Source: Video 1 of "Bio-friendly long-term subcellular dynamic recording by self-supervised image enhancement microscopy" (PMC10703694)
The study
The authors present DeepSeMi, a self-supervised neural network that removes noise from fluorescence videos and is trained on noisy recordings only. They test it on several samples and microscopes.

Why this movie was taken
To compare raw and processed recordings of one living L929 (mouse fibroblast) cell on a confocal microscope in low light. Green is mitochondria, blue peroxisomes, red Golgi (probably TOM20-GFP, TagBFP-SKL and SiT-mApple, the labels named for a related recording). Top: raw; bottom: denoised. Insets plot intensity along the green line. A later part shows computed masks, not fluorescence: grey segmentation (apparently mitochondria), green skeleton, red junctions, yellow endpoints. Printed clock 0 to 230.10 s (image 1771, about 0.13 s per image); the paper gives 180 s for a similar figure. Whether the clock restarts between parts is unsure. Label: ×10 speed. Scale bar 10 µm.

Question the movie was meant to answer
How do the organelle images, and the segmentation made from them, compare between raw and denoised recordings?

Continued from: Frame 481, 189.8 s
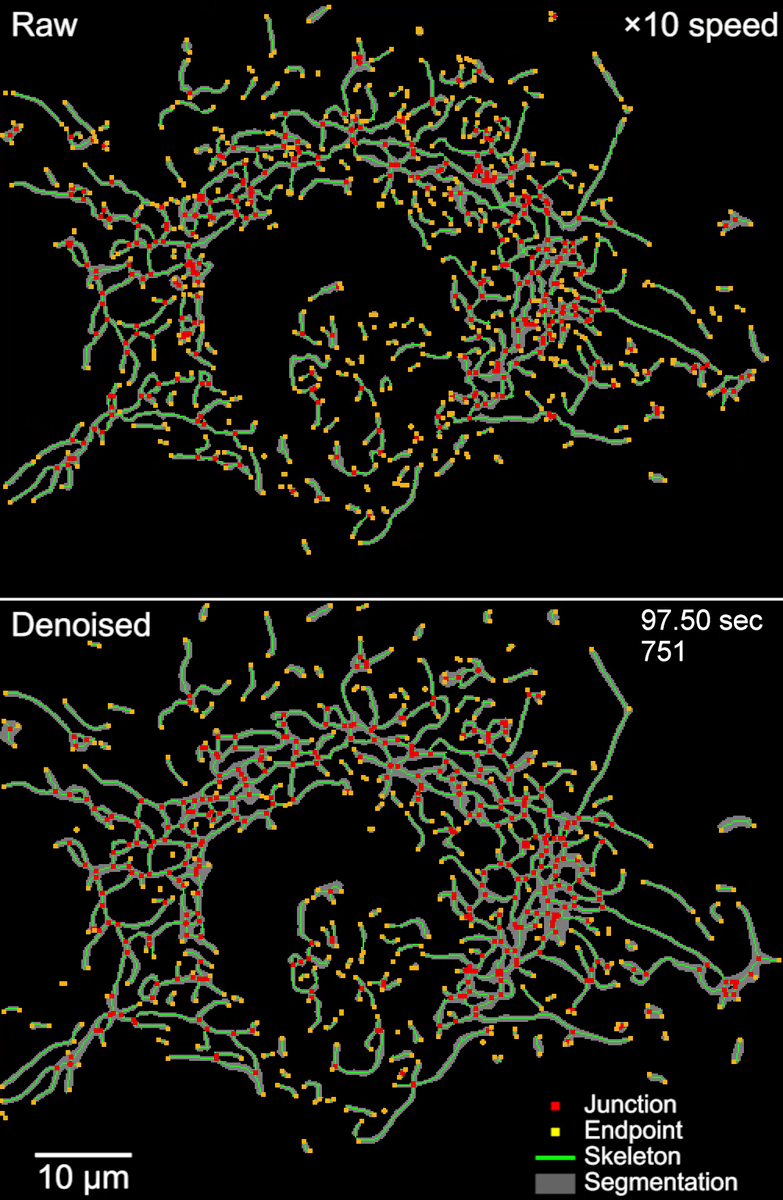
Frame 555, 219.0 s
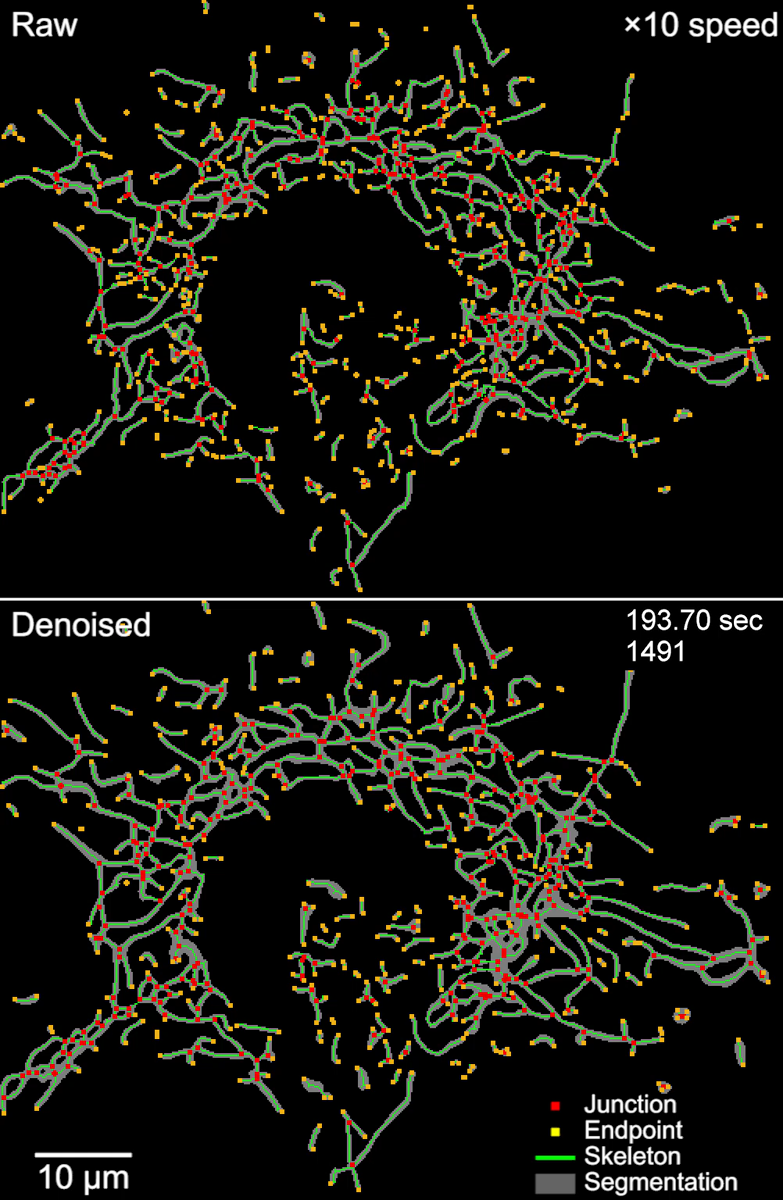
The mitochondria keep trading partners at the cell edge while the perinuclear network persists. The kinked peripheral tubule straightens by 161 s, and the apparent hook below the nucleus comes apart by 113 s and later forks, as in the overview of the same recording. The flank gap remains: the upper piece ends freely at first and later turns toward a Golgi-side tubule, while the lower piece becomes part of a loop.

The splayed bundle opposite the Golgi crescent gathers again into a compact strand by 193.7 s, its junctions multiplying in both masks. Parallel tubules packed too closely to resolve explain this better than new fusion.

Below the nucleus, the forked mitochondrion no longer reaches the perinuclear network from 178 s, leaving a gap in both masks. Fission or detachment fits, though a stretch leaving focus could look the same. At the other edge, the outer bent mitochondrion shortens into a more compact shape but keeps its link to the inward-running tubules through 193.7 s, favouring lasting attachment over chance crossing.

Within the nuclear outline, the tubules break into short, changing pieces, probably because weak or shifting focus drops them from the mask, so this is poor evidence of fragmentation.

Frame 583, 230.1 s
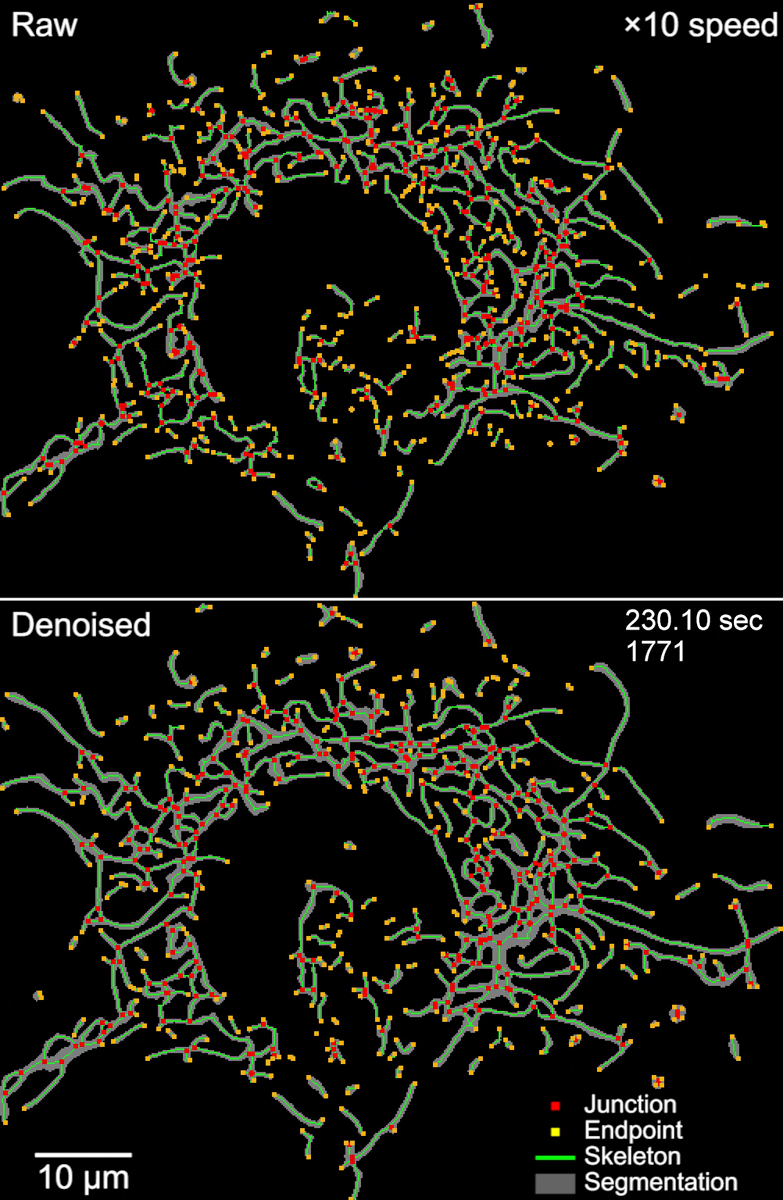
Mitochondria at the cell periphery keep bending, extending and detaching while the perinuclear network persists to the final clock reading here of 230.1 s. The number of free ends in the masks shows no upward trend over the recording, so fragmentation does not progress. The long peripheral tubule bends near 212 s and arcs by 224 s, and the tubule crossing it reaches outward at 218 s, then looks shorter, as in the overview.

Below the nucleus, a tubule connected to the perinuclear network at 194 s extends outward and lies free by 230 s in both masks, through fission or release from overlap. Nearby, a perinuclear loop gives way to a free-ended tubule pointing toward the forked mitochondrion, but still 2–3 µm short of it.

The inward-running tubule now extends past the outer bent mitochondrion, joined to it only in the denoised mask. This weakens my earlier preference for lasting attachment; crossing is equally possible.

Along the nuclear flank, a thin tubule advances from the lower network from about 220 s and meets the upper piece by 230 s, closing the gap that opened near 75 s. Its progressive advance favours a tubule extending into the gap over the original one returning to focus; whether the two fused is unknown.

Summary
In this fibroblast, a perinuclear mitochondrial network and a Golgi crescent stay in place while outer mitochondria are repeatedly pulled, bent, joined and released. This fits general knowledge of motors and tethers on microtubules, which are unlabelled here. The overview, enlarged view and masks show one recording with the clock restarted. The long peripheral tubule kinks by about 38 s, straightens by 161 s and arcs by 220 s.

The largest directed movement is a thin tubule extending about 12 µm at roughly 0.5 µm/s (193–216 s), then partly retracting. Contacts are often temporary: a bridge at the cell edge forms by 30 s, thins to a thread and parts by 42 s. The nuclear-flank tubule parts by 75 s, and a thin tubule closes the gap by 230 s. In the enlarged view, the descending tubule leaves the main junction (97–107 s), rejoins by 119.6 s and leaves again by 221 s; a small mitochondrion lies free by 200 s, rejoins by 221 s and nearly separates by 231 s. Some partings look like division, but fusion and fission remain unproven. Peroxisomes mostly stay local, and some lie along tubules. The mitochondria remain largely tubular, with no progressive fragmentation.

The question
The movie answers this partly. Denoising turns raw grains into continuous tubules and separate peroxisomes (0.0 s), and resolves apparent mitochondrial walls at clock 18.2 s (86.2 s). Raw grains support most large movements, so these were not invented, although fast sweeps can smear.

In the masks, noise mimics fragmentation: raw carries about 1.3 times as many free ends throughout, with slightly fewer junctions on average, and it breaks the outer bent tubule at 160.5 s. Yet denoised masks merge crowded tubules, and some tiny mitochondria still receive implausible junctions. Without a high-light reference, a count of errors or a focus control, better continuity is clear but true connectivity is not.

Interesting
1. *Thin tubules that extend, thin and part.* The crossing tubule, the bridge and the bulb on its narrow stalk resemble two processes known in other cells: kinesin-driven dynamic tubulation (PMC7478960) and tension-driven tail division (PMC10998583). I am confident of the movements, but not of membrane fusion or fission. Photoactivating a matrix protein in one partner would test content mixing; depleting KIF5B or Drp1 would test the machinery.

2. *A stalled Golgi-marker carrier.* One punctum makes three inward runs, totalling about 13 µm between 88 and 139 s, then stalls beside a hooked mitochondrion for roughly 90 s. Raw catches it mid-run, so I am fairly confident it is one object. It could be a paused carrier, an endosome holding the label, or a mitochondrial contact; in other cells, Golgi-derived vesicles contribute to mitochondrial division (PMC10095118). Faster tracking, nocodazole and a contact reporter could separate these.

3. *Organelles within the nuclear outline.* Golgi and mitochondria persist there throughout the overview, and a thin tubule briefly reaches from the nuclear flank toward the patch near 18 s. This suggests a nuclear fold or hole, or cytoplasm above or below the nucleus. I am confident of the patch, not its depth. A z-stack with DNA and lamin labels would tell.

